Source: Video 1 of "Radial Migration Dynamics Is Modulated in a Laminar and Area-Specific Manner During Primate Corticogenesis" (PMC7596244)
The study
The authors culture 300 µm parasagittal slices of embryonic cynomolgus macaque occipital cortex, label cells with an EGFP retrovirus, and film young neurons destined for deep or upper cortical layers in visual areas 17 and 18, comparing shape, speed and paths.

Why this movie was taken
It is an example of the slice recordings used for manual cell tracking, here in area 17 at about embryonic day 78, when neurons for the upper (supragranular) layers are being produced. The retrovirus infects cycling progenitors, so EGFP (grey, bright on black) marks them and their progeny. Single panel; printed labels give the compartments: OSVZ (outer subventricular zone, a germinal zone) at the bottom, OFL (outer fiber layer) in the middle, SP (subplate) at the top. The cortical surface lies beyond the top. Two-photon imaging, stacks about 80 µm deep, one frame per 1.5 h over 142.5 h, starting 4 days after infection. No clock or scale bar is visible in the frames seen.

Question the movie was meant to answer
How do the labelled cells behave over several days in these compartments, and if they move, along what paths and with what timing?

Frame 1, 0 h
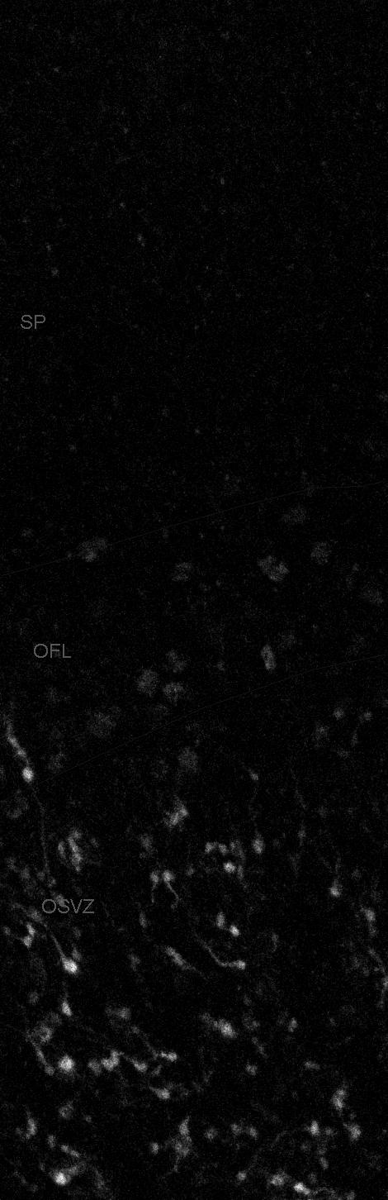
In the fetal macaque visual cortex, the OSVZ is a large germinal zone where basal radial glia and intermediate progenitors divide to produce, at this age, mostly upper-layer neurons. In other work, newborn neurons often pass through a multipolar phase, then become bipolar and climb along radial glial fibres with a leading process ahead and the nucleus following in steps. Their route to the cortical surface crosses the axon-rich OFL, then the subplate, where early neurons and incoming axons provide further cues. Because the retrovirus integrates only in dividing cells, EGFP marks progenitors and the progeny that inherit it, so the recording can test when cells leave and which paths they take.

Four days after infection, the labelled population is still concentrated in the OSVZ. Its bright cells are varied: some are rounded or clustered, perhaps recent sisters, while others carry one thin process. These processes point surfaceward in some cells and away from the surface or obliquely in others, so the cells share no common radial orientation. Shape alone cannot separate progenitors from young neurons. The OFL holds only faint, blurred bodies of uncertain identity, and the subplate is nearly empty of labelled cells, so any large-scale migration across it has yet to appear.

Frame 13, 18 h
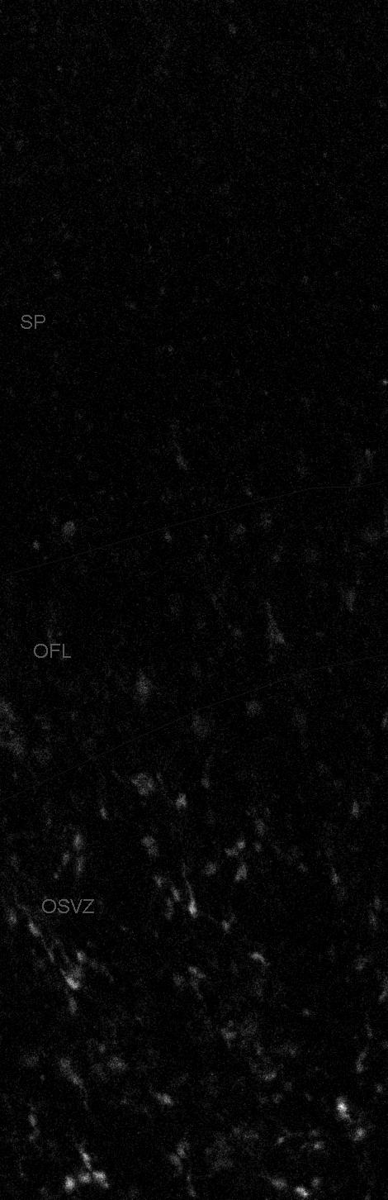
Some labelled cells begin to behave like young neurons leaving the OSVZ, each extending a process toward the surface before its soma follows. In the mid-OSVZ, one cell starts with a sharply bent process; by 3 h its soma has shifted sideways to the bend, so that soma and process lie on one surfaceward line. It then barely moves until about 8 h and climbs along that line in uneven steps to 18 h. This fits a leading process that anchors ahead while microtubules and actomyosin draw the nucleus up behind it, probably along a radial glial fibre, though neither is labelled.

Farther up, what is probably a single bipolar cell climbs through the upper OSVZ between 5 and 12 h, holds its soma at the OFL border behind a long surfaceward process until 15 h, and lies inside the OFL by 17 h. A faint spindle-shaped cell now lies in the lower subplate.

Most cells stay in the OSVZ, so departure is staggered. The faint rounded bodies in the OFL change place from frame to frame without a leading process, which suits motile cells such as microglia better than climbing neurons. Paired somata at 6–9 h could be new sisters or neighbours. The general dimming need not mean cell loss, as focus or bleaching could cause it.

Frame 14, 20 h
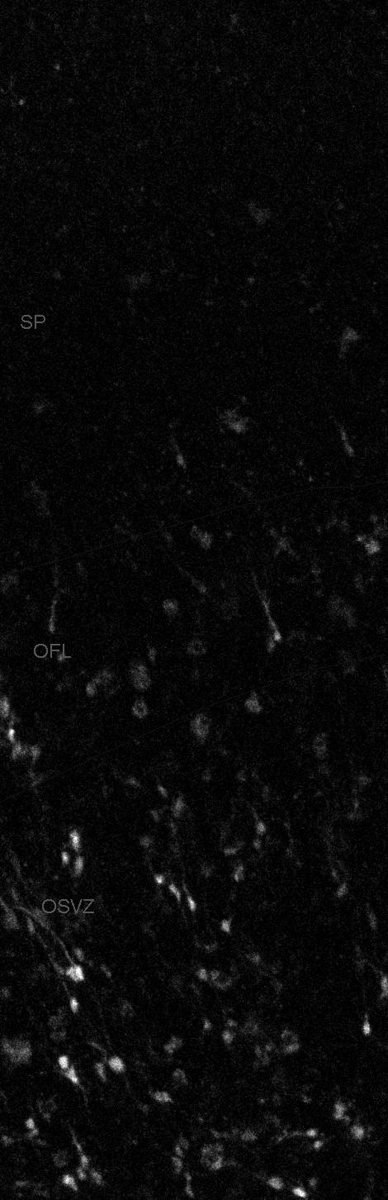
Over this short interval the labelled cells mostly hold position while their polarity becomes readable. In the OSVZ, a bright soma or tight pair now shows long, thin processes running obliquely toward the surface, and the cell just below it also carries a surfaceward process but has not moved. Such processes could be leading processes of young neurons or basal fibres of radial glia, so shape alone does not show which cells are leaving.

In the OFL, the bipolar cell keeps its long surfaceward process with its soma almost stationary, and the spindle cell at the subplate base also stays put. This fits a pause between nuclear advances. Similar thin cells in the OFL and near the subplate suggest that several neurons are already on this route.

Because signal rises across the whole field at once, better detection probably reveals these cells, rather than sudden EGFP expression or mass arrival. This supports an imaging cause for the earlier dimming.

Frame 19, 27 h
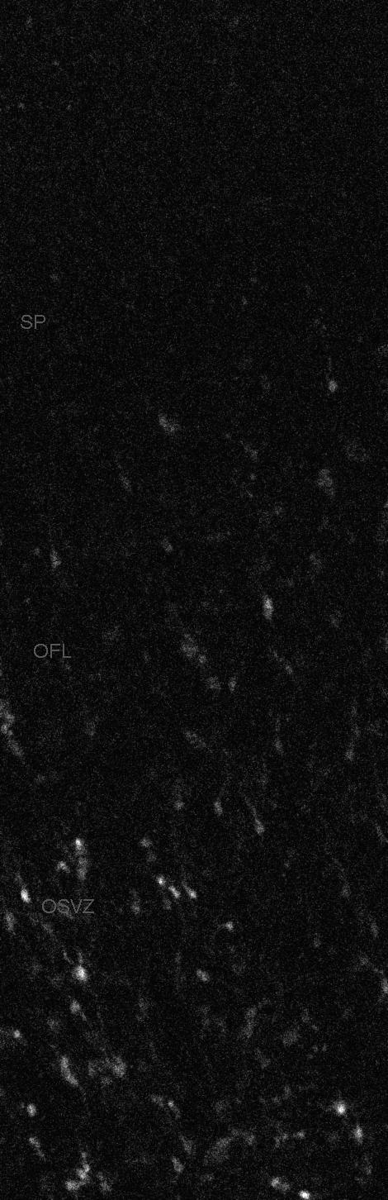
Several young neurons in the OFL and at the subplate base now advance surfaceward in steps, while most bright OSVZ cells stay put. The bipolar OFL cell keeps its soma nearly still until about 26 h, although its leading process appears thickened just ahead of the soma at 24–26 h. By 27 h the soma lies farther along that line, supporting the pause proposed earlier. In other migrating neurons, the centrosome enters such a swelling before the nucleus is drawn in; here that is inferred. The spindle cell enters the lower subplate through uneven advances at 21–23 h and 24–27 h, and another thin OFL cell also climbs. Their different timing suggests that each cell runs its own cycle.

The bright OSVZ soma retains its long surfaceward process without advancing, which favours a basal radial glial cell over a migrating neuron, though a paused neuron remains possible. Faint, irregular bodies that shift without radial direction may be microglia carrying labelled debris.

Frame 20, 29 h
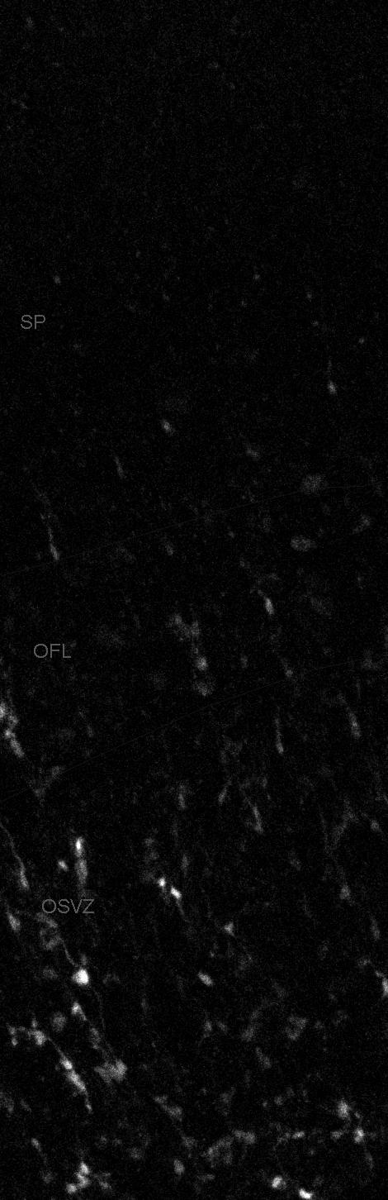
The OSVZ's stationary bright cell now looks more like a basal radial glial progenitor than a departing neuron. Its soma has not moved, yet it carries a kinked surfaceward process and what appears to be a second fine process running toward the ventricle. In other macaque work, some OSVZ basal radial glia bear both processes, although a paused neuron with a trailing process could look similar. Because lower background sharpens detail across the slice, the second process may be newly detected rather than newly grown. The same caution applies to a branched cell deeper in the OSVZ, which could be a multipolar young neuron or microglia.

Near the upper OSVZ edge, one spindle cell creeps surfaceward behind a long leading process. The tracked OFL bipolar cell and the subplate spindle cell barely move, fitting another pause after their recent advances.

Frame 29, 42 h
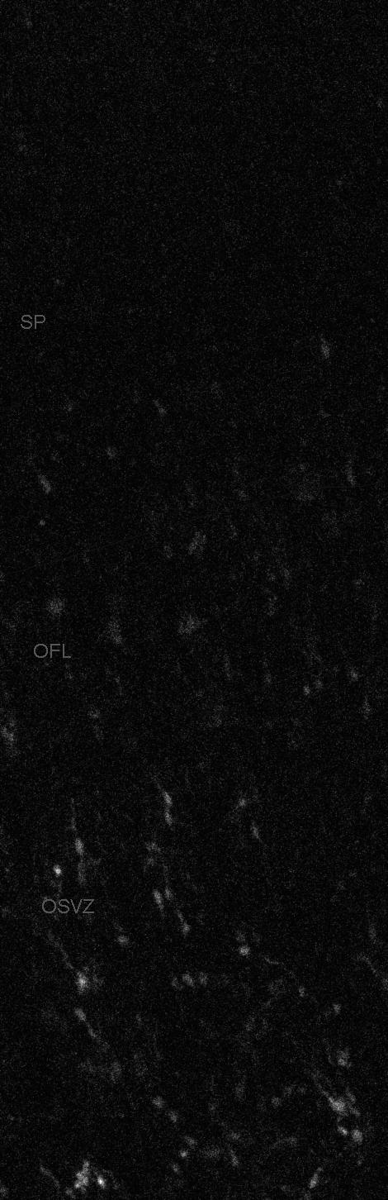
The stationary bright OSVZ cell may have divided, which would strengthen its reading as a basal radial glial progenitor. Its soma is rounded at 29 h, resolves into two equally bright, touching bodies stacked radially at 30 h, and is a single elongated profile from 32 to 36 h. The surfaceward process persists throughout, as known for dividing basal radial glia. However, the two bodies are distinct in one frame only and the cell is a single compact soma again by 39 h, so a daughter either lies hidden above or below it in projection or there was only a passing overlap of two cells.

Nearby, a faint cell with a long leading process jumps surfaceward between 33 and 36 h, then holds still with a shorter process, as if its nucleus had closed on the leading tip. The subplate spindle cell, almost still since 27 h, stretches its process, advances between 36 and 38 h, then pauses again. Another cell climbs from the OFL–subplate border into the lower subplate between 33 and 39 h. These offset steps again suggest independent migration cycles. Field-wide dimming at 42 h prevents inferring cell loss.

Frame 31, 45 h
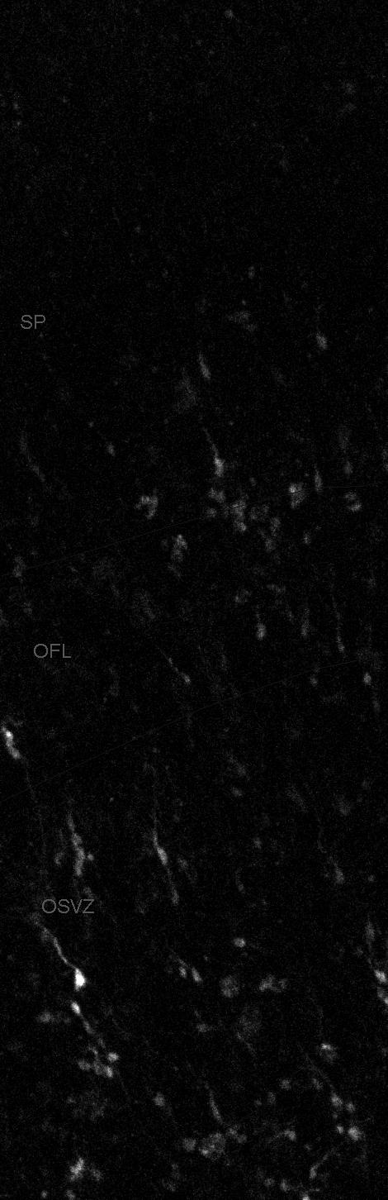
Young neurons in the OFL and near the subplate keep advancing, but out of step. Between 44 and 45 h, one neuron near the OFL–subplate boundary probably moves its soma well surfaceward into the line of a process already visible ahead of it. A deeper OFL neuron also advances, and its visible process shortens as if the soma were closing on the tip. A neighbour barely moves with its process extended, and the leading subplate spindle cell holds still. These differences fit somal translocation on separate cycles rather than tissue drift. In the OSVZ, another bipolar cell also advances, though its apparent trailing process may be a follower lying in line.

Around the OFL–subplate boundary, a group of lumpy, granular bodies without leading processes is conspicuous at 44–45 h and changes shape between the two frames. Phagocytes such as microglia would look like this, although dying cells are possible.

The presumed basal radial glial cell holds its soma and kinked process steady. The bright cell just beneath it, present since the start, now has a clear ventricle-directed fibre, so the second process assigned to the upper cell at 29 h may belong to this neighbour. Cells reappearing by 44 h show that the dimming at 42 h was not cell loss.

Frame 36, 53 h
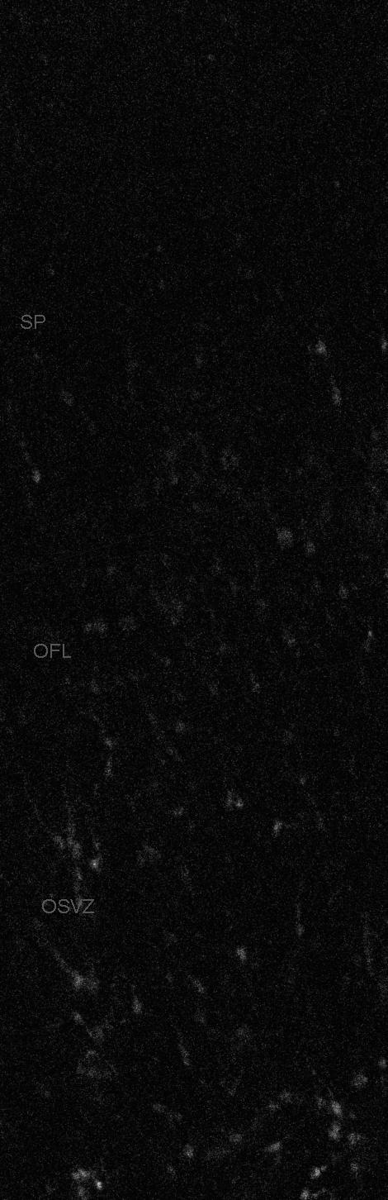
Young neurons continue to climb out of the OSVZ, and one now passes the presumed basal radial glial cell, showing mover and non-mover side by side. Its small soma lies beside that cell at 47 h behind a long surfaceward process, then rises along the process in every frame through 52 h, probably on a radial fibre. The glial cell keeps its soma and kinked process in place and dims along with the rest of the field.

Farther up, the bipolar cell in the upper OSVZ shortens its trailing extension, or is caught by its follower, by 47 h, then probably climbs obliquely, taking its longest step by 50 h and entering the OFL by 53 h. At the subplate, the leading spindle cell becomes rounder and stays put throughout, as it has since about 39 h, whereas a follower advances after 47 h and again by 52 h to lie just beneath it. This long halt in the subplate could be a pause for local cues or a stalled cell. Dimming at 53 h again prevents inferring cell loss.

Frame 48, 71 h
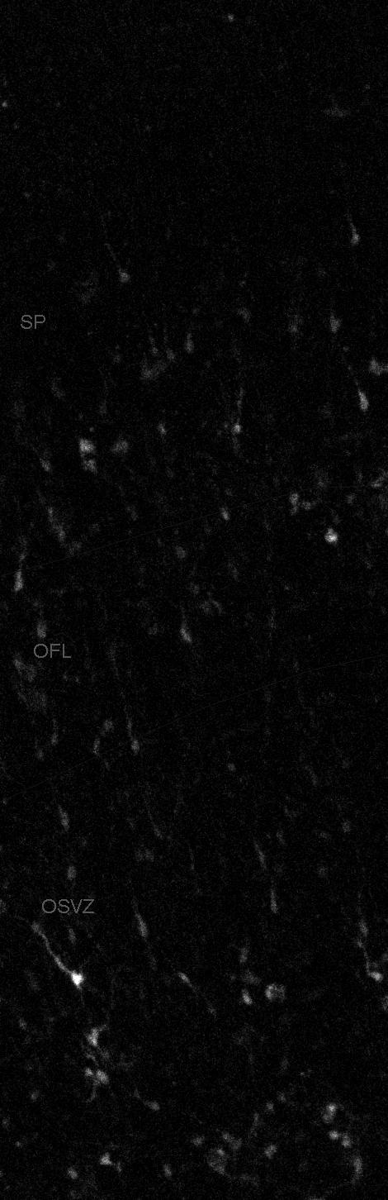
Neurons keep streaming from the OSVZ into the subplate, and one OSVZ cell shows how uneven a single journey is. Just deeper than the presumed basal radial glial cell's level, it probably runs surfaceward behind a long leading process between 55 and 59 h, only creeps for about ten hours, then takes a longer step by 71 h. Two somata stacked in the upper OSVZ separate as the upper one advances by 65 h and the lower one stays, so proximity on a shared path does not synchronise them.

In the subplate, another bipolar neuron, already beyond the long-paused spindle cell, rises steadily from 62 to 71 h, so this zone is passable even while other cells wait. The spindle cell itself probably resumes climbing between 62 and 67 h, after roughly a day almost in place, though crowding leaves its identity uncertain. That favours a long pause over permanent arrest.

The glial cell is bright again by 56 h, so the dimming at 53 h was not loss of EGFP. Its soma and kinked process persist; it looks broader at 68 h, but that dim frame cannot establish another division. Below it, a cluster keeps a long, curved surfaceward fibre without leaving, suggesting another resident progenitor; its top holds two touching bodies from 55 to 67 h that merge into one profile by 70 h.

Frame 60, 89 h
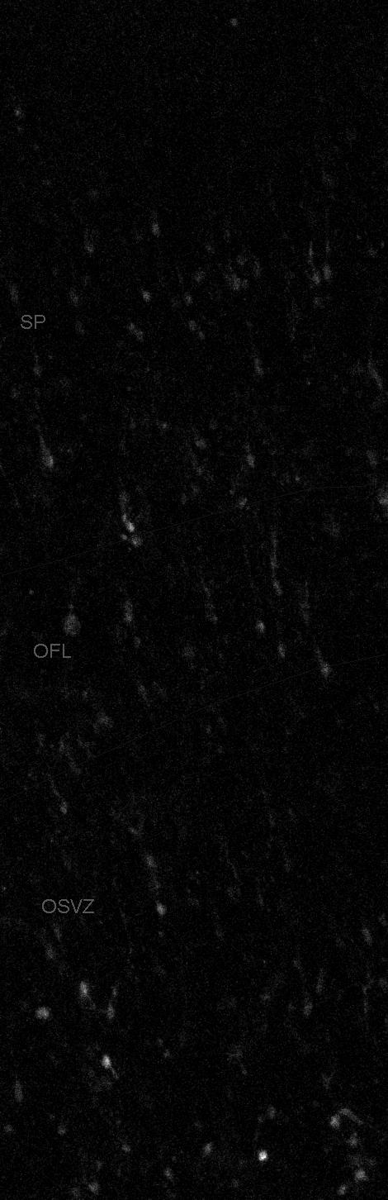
The presumed basal radial glial cell now probably divides, the clearest division so far. Its soma is single and round at 77 h, elongates along its surfaceward process by 80 h, and is two bodies on that process by 82 h. The lower one keeps the parent's place, while the upper moves steadily up the fibre through 88–89 h, past the fixed swelling at the kink, so it is a moving soma rather than that swelling. In other primate work, the upper daughter of a dividing basal radial glial cell usually keeps the basal process [PMC6710321]; here the process becomes hard to follow by 89 h, so inheritance is inferred.

The deeper cluster is less clear. Its top shows two touching bodies again at 77 h, but two were already resolved there earlier, so separation of overlapping neighbours is as likely as division. By 85 h a spindle-shaped body lies higher on the curved fibre, while a bright cell moves toward the ventricle by 86 h, against the neuronal stream.

Meanwhile young neurons fill the subplate. The leading one climbs between 74 and 80 h, then slows, and an OFL neuron advances behind its long process from 83 to 89 h. The OSVZ thus appears to generate cells while earlier progeny continue outward.

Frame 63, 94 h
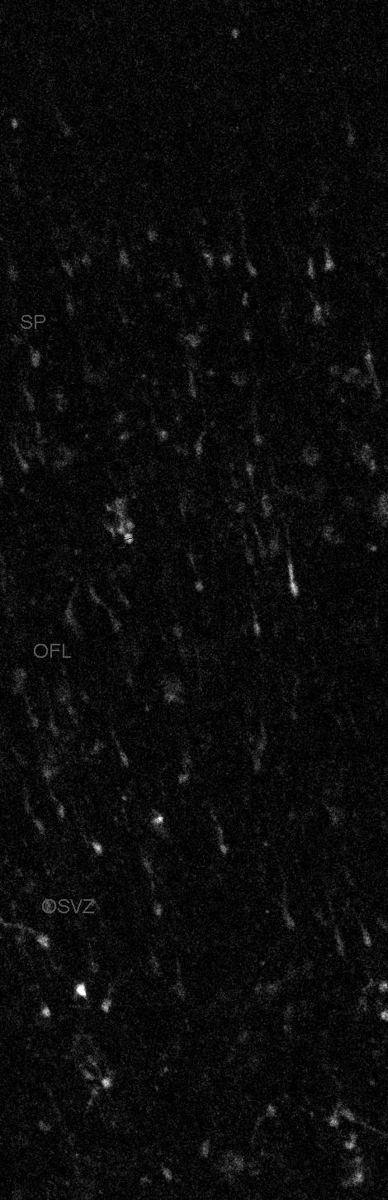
Neuronal exit from the OSVZ continues, with climbers passing residents that do not move. One bipolar neuron in the upper OSVZ, clear by 91 h, climbs at a nearly even pace to 94 h, its soma following a long surfaceward process. An OSVZ cell close beside its path keeps its soma and process fixed throughout, so this is active translocation rather than tissue drift. In the OFL, another neuron takes its longest step by 91 h, then slows, its leading process thick and bright at 94 h.

Deeper in the OSVZ, the lower product of the recent probable division still holds the parent's place. Where the upper one had climbed, a cell with a long surfaceward process is visible at 94 h, which fits a daughter that has kept or regrown a basal fibre, although dim frames interrupt the track.

In the upper subplate, several neurons barely advance, so cells may be slowing or accumulating here, though none is proved arrested. Spindle cells farther surfaceward at 94 h may simply be better detected, since signal rises field-wide.

The granular, almost stationary cluster at the OFL–subplate border could be dying cells or microglia that engulfed labelled debris.

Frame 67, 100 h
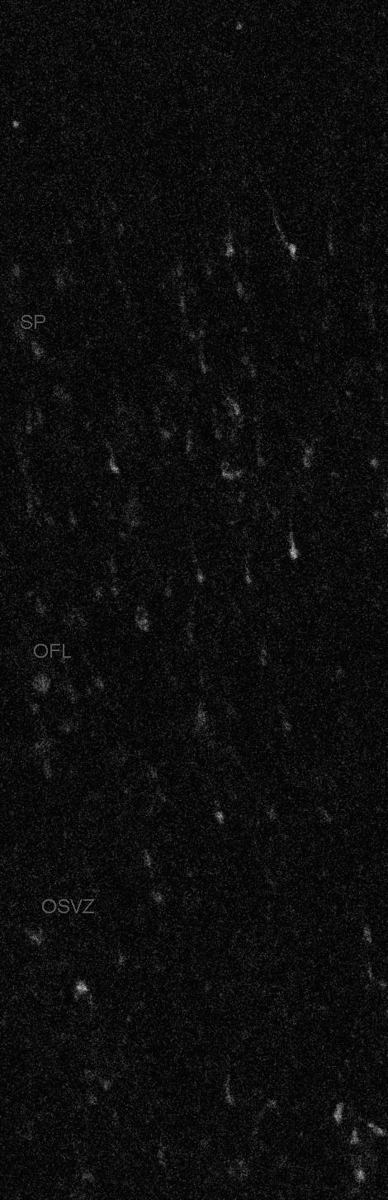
The advance continues on separate clocks, and one OFL neuron probably shows a long wait ending in a fast nuclear step. It barely moves from 94 h, rounds up at 96 h, regains a surfaceward process by 97 h, stretches at 99 h, and by 100 h lies well ahead, while a follower climbs gradually. The bright OFL neuron does the reverse: its soma moves up by 96 h, then nearly stalls as its thick leading process shortens. This fits cytoskeletal pulling in bursts.

In the upper subplate, a neuron with a long, curved leading process climbs in every frame, drawing level with neighbours that barely move. The slowing noted at 94 h is therefore not a barrier to every cell.

A bright OSVZ cell keeps its soma fixed beside an oblique fibre, consistent with a resident progenitor. The granular OFL cluster, called stationary earlier, compacts, shifts slightly and is gone by 99 h, which favours a motile phagocyte, though debris leaving the imaged depth is possible. Dimming at 100 h prevents inferring cell loss.

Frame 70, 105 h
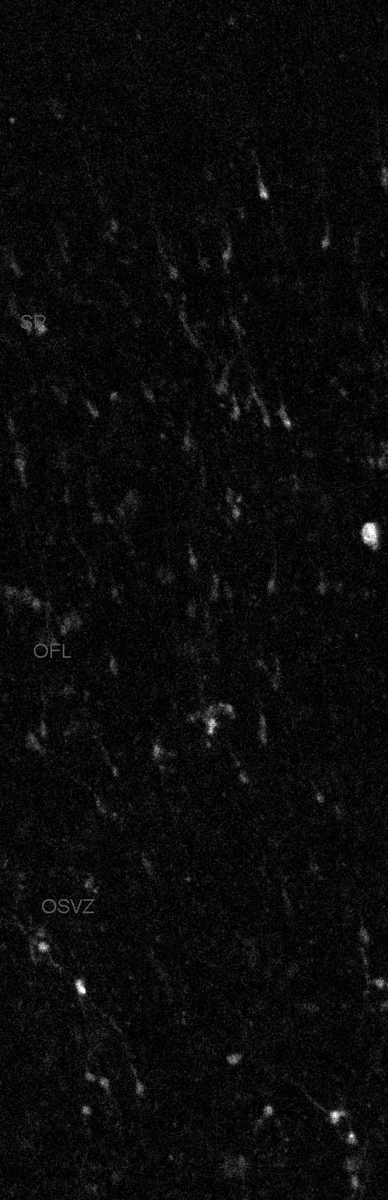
Young neurons cross from the OFL into the subplate on separate clocks, and one now makes a sustained run. The brightest, pear-shaped neuron near the OFL–subplate border takes three long steps between 100 and 105 h, drawing level with a neighbour that only creeps, so nuclear advances can follow one another without a visible pause. Higher up, the neuron with the curved leading process barely moves until 102 h, then climbs past two near-stationary neighbours, again showing that slowing there is cell-specific.

In the OSVZ, the bright resident keeps its soma fixed while a deeper cell climbs obliquely toward it, their thin processes apparently joined by 105 h. The climber may be using the resident's ventricle-directed fibre, although its own leading process could span the gap.

A granular body near the OSVZ–OFL border rounds up, then spreads lobes without travelling radially, as a phagocyte might. A large round body near the subplate base, partly cut off by the edge of the imaged field, only brightens in place. It could be a dying or rounded cell coming into focus, and nothing here identifies it as a phagocyte. Cells reappearing at 102 h show the 100 h dimming was not loss.

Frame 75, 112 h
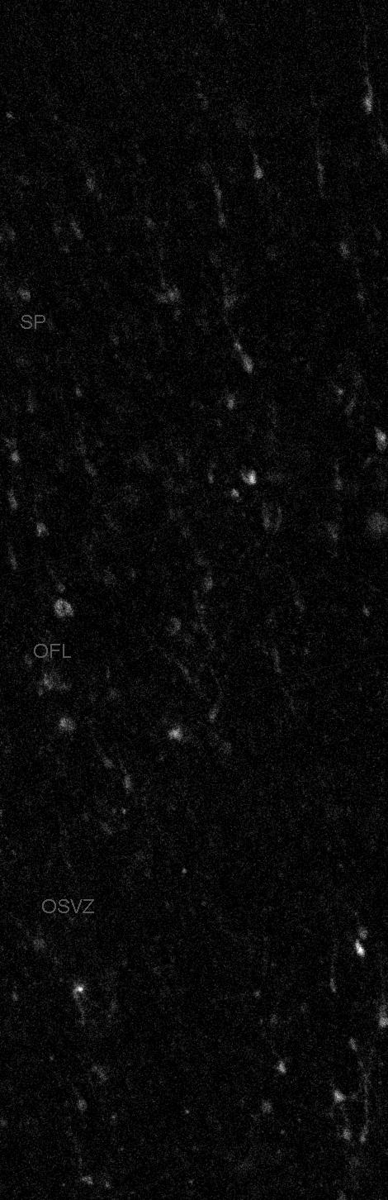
Young neurons keep climbing on separate cycles. In the lower subplate, the fast-moving neuron of the last interval probably takes one more long step by 106 h, then almost stalls behind a long leading process, so even a sustained run ends in a pause. Higher in the subplate, one neuron advances in nearly every frame while another only creeps. A third waits until 108 h before moving, again showing cell-specific timing.

In the OSVZ, the climber keeps rising along the fibre toward the bright resident until about 111 h, when a faint soma lies just deeper than it, supporting the fibre's use as a guide. The resident stays put but looks rounder by 111–112 h, perhaps before division, though no daughters appear. A deeper cell spreads several thick branches at 108–109 h and is compact by 112 h, as a multipolar neuron or microglia might.

The large body at the edge of the field near the subplate base swells and fades in place; either a dying cell leaking EGFP or a change of focus could look like this. A nearby granular body becomes ring-shaped, then compacts, perhaps a phagocyte with a vacuole.

